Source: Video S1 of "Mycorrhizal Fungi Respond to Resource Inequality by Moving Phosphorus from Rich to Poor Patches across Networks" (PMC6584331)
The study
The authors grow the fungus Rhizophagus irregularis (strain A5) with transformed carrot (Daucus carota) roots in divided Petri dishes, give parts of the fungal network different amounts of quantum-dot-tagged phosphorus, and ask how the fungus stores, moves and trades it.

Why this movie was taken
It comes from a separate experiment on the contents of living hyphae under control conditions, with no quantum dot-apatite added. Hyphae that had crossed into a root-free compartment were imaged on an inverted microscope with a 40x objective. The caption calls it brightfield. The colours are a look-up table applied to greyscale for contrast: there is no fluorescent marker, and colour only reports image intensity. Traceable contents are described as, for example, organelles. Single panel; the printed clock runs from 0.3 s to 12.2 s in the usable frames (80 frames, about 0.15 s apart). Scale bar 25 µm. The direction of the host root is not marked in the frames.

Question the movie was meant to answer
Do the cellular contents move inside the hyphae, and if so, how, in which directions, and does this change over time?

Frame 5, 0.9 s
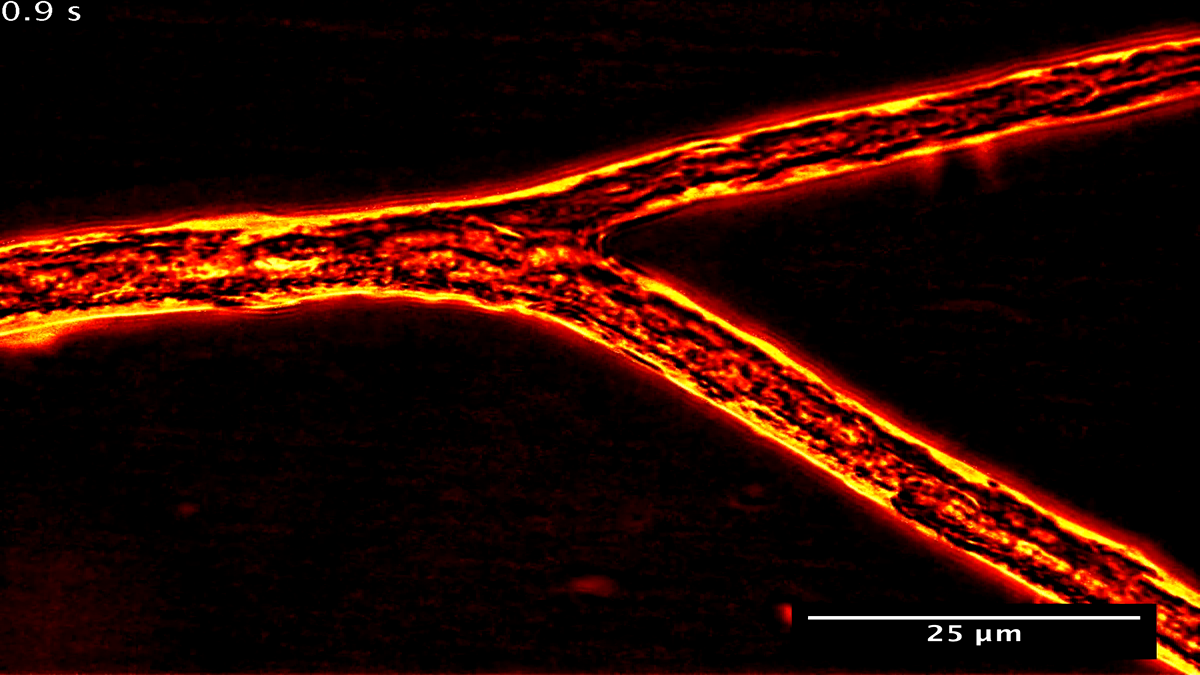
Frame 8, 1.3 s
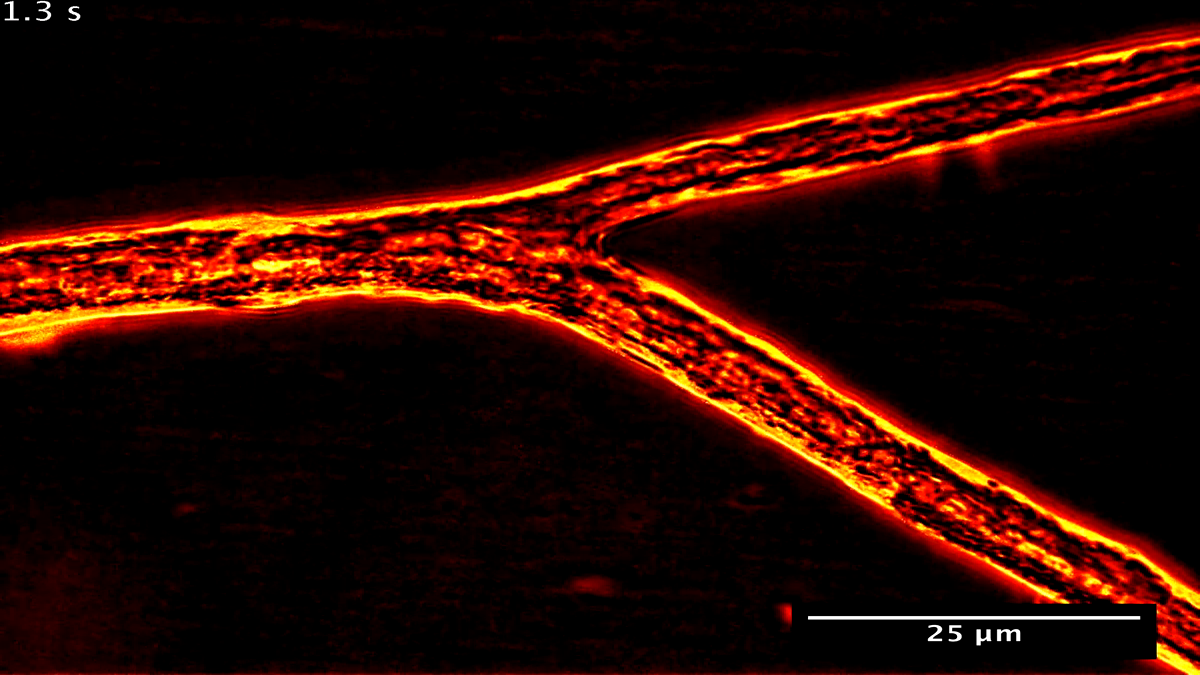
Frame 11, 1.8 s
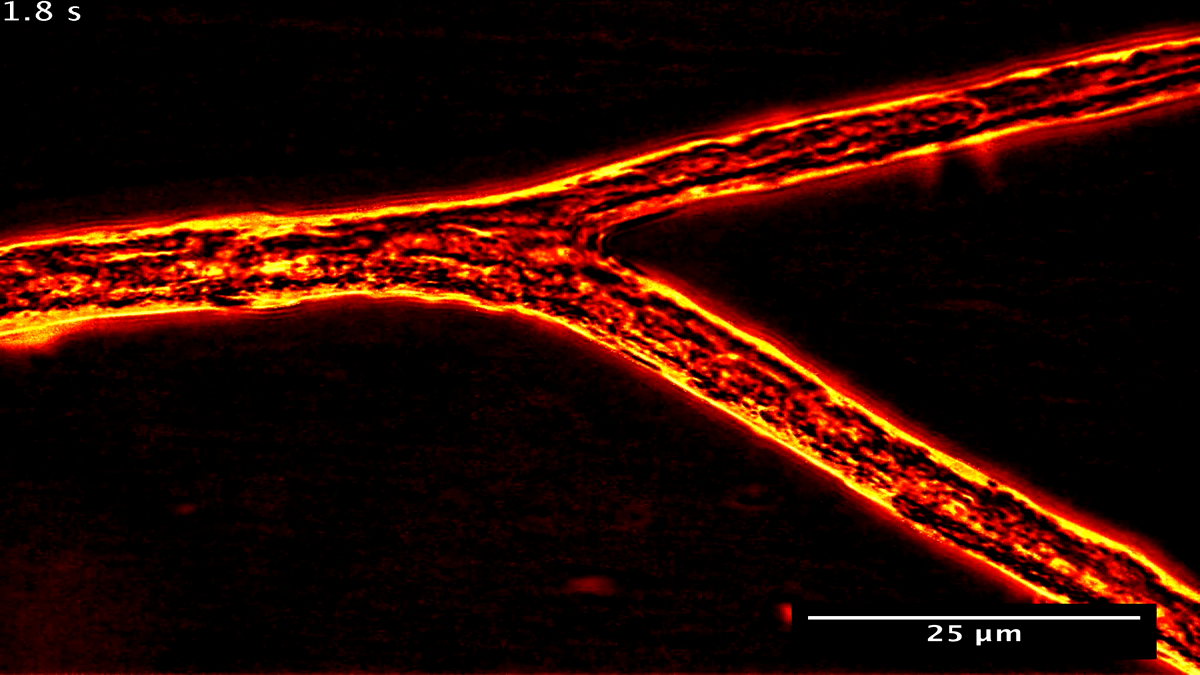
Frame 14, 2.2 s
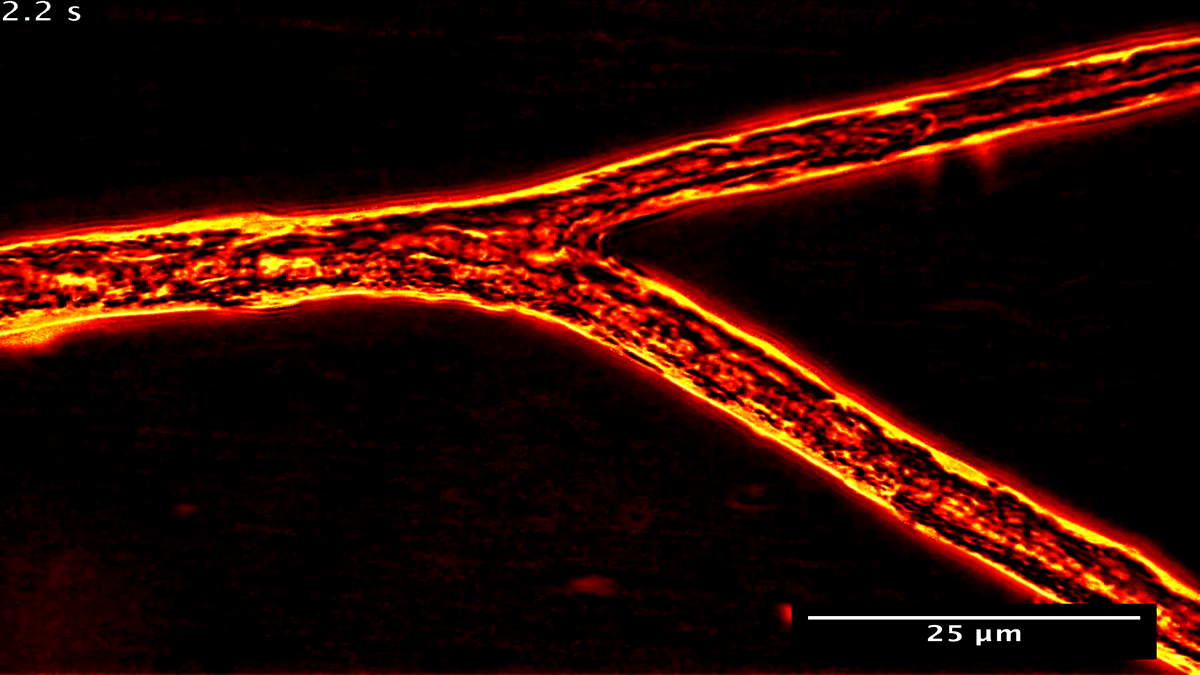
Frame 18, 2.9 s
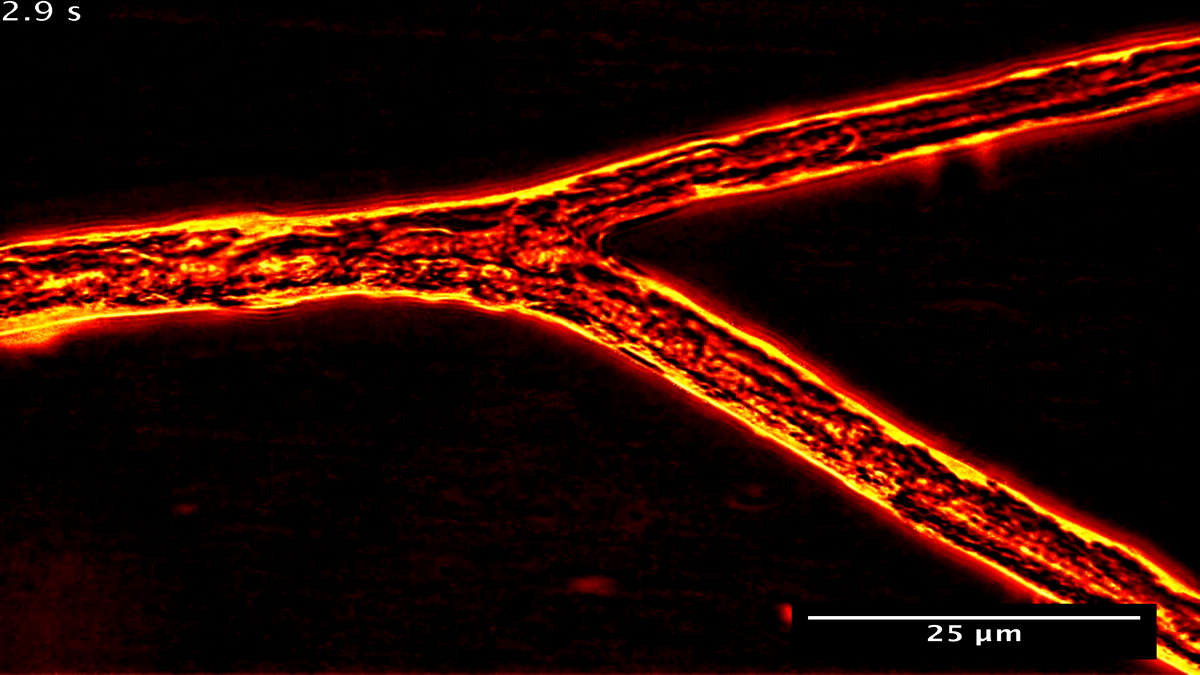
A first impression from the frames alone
Outward traffic runs at nearly one speed in every tube and lane. Seen: material heading up the trunk and out along the branches moves at about 5 to 6 µm/s in a 6 µm trunk, a 6 µm branch and a 4 µm branch. The lane may be half a lumen or a narrow wall strand (slower, about 4 µm/s, when first seen). A mottled patch also goes out along the thinner branch at about 6 µm/s while contents there come in at 13 to 18 µm/s. Inference: pressure-driven speed should depend on tube width, lane width and the opposing stream. A shared speed fits a motor-set or track-set rate better, with the fast variable import as the hydraulic part. Driving the two directions by different mechanisms would let the fungus run steady transport through fluctuating flow.

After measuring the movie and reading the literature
One particle holds course against a fast counter-stream
In one forked fungal thread, outward-moving contents travel at roughly 3 to 6.5 µm/s in both branches and the trunk, and one tracked particle keeps about 5 µm/s while its surroundings rush the other way more than three times faster, but the outward speed falls as the inward stream strengthens and the cause was not tested.

The tests that would settle the mechanism, cytoskeletal inhibitors and an osmotic step, cannot be run on a recorded movie. The one refuting test that could be run, whether outward speed follows the import, came out against the claim in 3 of 3 regions.

A hypha of this fungus is a tube without cross-walls that carries goods both ways. The first reader proposed that traffic leaving the trunk has one speed whatever the tube, so that motors or tracks set it. I straightened the trunk and branches and measured speeds by correlation and kymograph.

Part of the observation holds. Outward material runs at 5.78 and 5.81 µm/s in the broad branch and 5.31 in the lower trunk, far above shuffled controls. In the thin branch a particle goes out at 5.09 µm/s for 21 µm in a lane dominated by inward texture at 14-19 µm/s. This is a single object: my earlier three tracks coincide and are its core and fringes.

Much speaks against a set speed. The wall strand runs at 3.2-4.5 and the thin branch near the fork at 2.8-4.8 µm/s. Outward speed falls as import rises, r 0.72-0.90 on 44 frame pairs, though only by 4-9% of the import's change; slow drift in both streams could contribute. Trunk and broad branch share one lane of similar width, so continuity predicts their match. A flat profile does not show motors, because the inward stream is as flat. The other movie does not repeat the pattern (0 of 1): its tubes run at different speeds at once and one swings between about -20 and +10 µm/s.

Frame timing is uneven, which I corrected for, and Methods give 10 Hz against about 6.6 Hz printed, so absolute speeds may be 1.5 times too low.

The source paper fits a slow fraction near 5.5 µm/s away from the root and 5.4 toward it, so this speed is not special to outward traffic. A later study (PMC11882455) finds two-way streams in most of 1,600 videos, with speeds that vary with network position, and leaves the mechanism open.

Seen: weak but consistent coupling, and one particle moving against its surroundings. Untested: what drives either stream, and whether that particle lies at another depth. A drive partly separate from the import in this hypha is about even odds; a motor-set shared speed is unlikely (about 15%). 'Outward' means away from the trunk, since root direction is unmarked.

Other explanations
1. Continuity: trunk and broad-branch lanes are one lane of similar width, so equal speed is expected whatever the drive. Likely the reason for that match (70%); does not cover the thin branch.
2. One pressure field drives both directions. For: coupling in 3 of 3 regions. Against: outward speed changes little while import changes several-fold. About 30%.
3. Passive return flow balancing the import. Against: outward speed falls rather than rises as import grows. About 10%.
4. The counter-moving particle lies at another depth, in an outward layer, so it never meets the inward stream. Projection cannot exclude it. About 30%; it overlaps with 2.
5. Slow drift over 12 s in both streams produces the correlation. Possible: one excursion of the import, blocks not independent.
6. Flat profile proves motors. Rejected: the inward stream is equally flat, -16.5 to -19 µm/s across the thin lumen.
7. Frame-timing artefact: explains the jump at 51-58 and the half steps, not the counter-moving particle, whose frames include half steps already corrected.

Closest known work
Nearest: PMC11882455 (opened, passages): R. irregularis kymographs, simultaneous antiparallel streams in most of 1,600 videos, abrupt switching, average speeds stable over days, tipward about 30% faster early on. Speeds rise with network centrality and distance from the tip, which speaks against a universal set speed; the mechanism of antiparallel flow is posed as an open question. Source PMC6584331 (opened): same strain, ~5 µm/s fraction in both directions. PMC4690613 (Nitella; abstract in search only, not opened): flat profile from motor sliding. Left as new: a within-hypha measurement that outward speed changes by only 4-9% of the change in import, and one particle holding about 5 µm/s in a counter-streaming lane. Neither appeared in the passages I read; the search was limited to 10 queries of open papers.

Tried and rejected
Three independent counter-moving tracks (my first draft): rejected, one object. Jump to about 11 µm/s at frames 51-58 as a pulse: rejected as likely uneven frame timing. Flat lane profile as proof of motors: rejected, inward stream is flat too. A shared speed in movie 2: not found. First correlation with import used poor thin-branch estimates (0.80, 0.68, 0.48); on valid frames the coupling is stronger (0.90, 0.79, 0.72). A check gave no output and was rerun as a check.

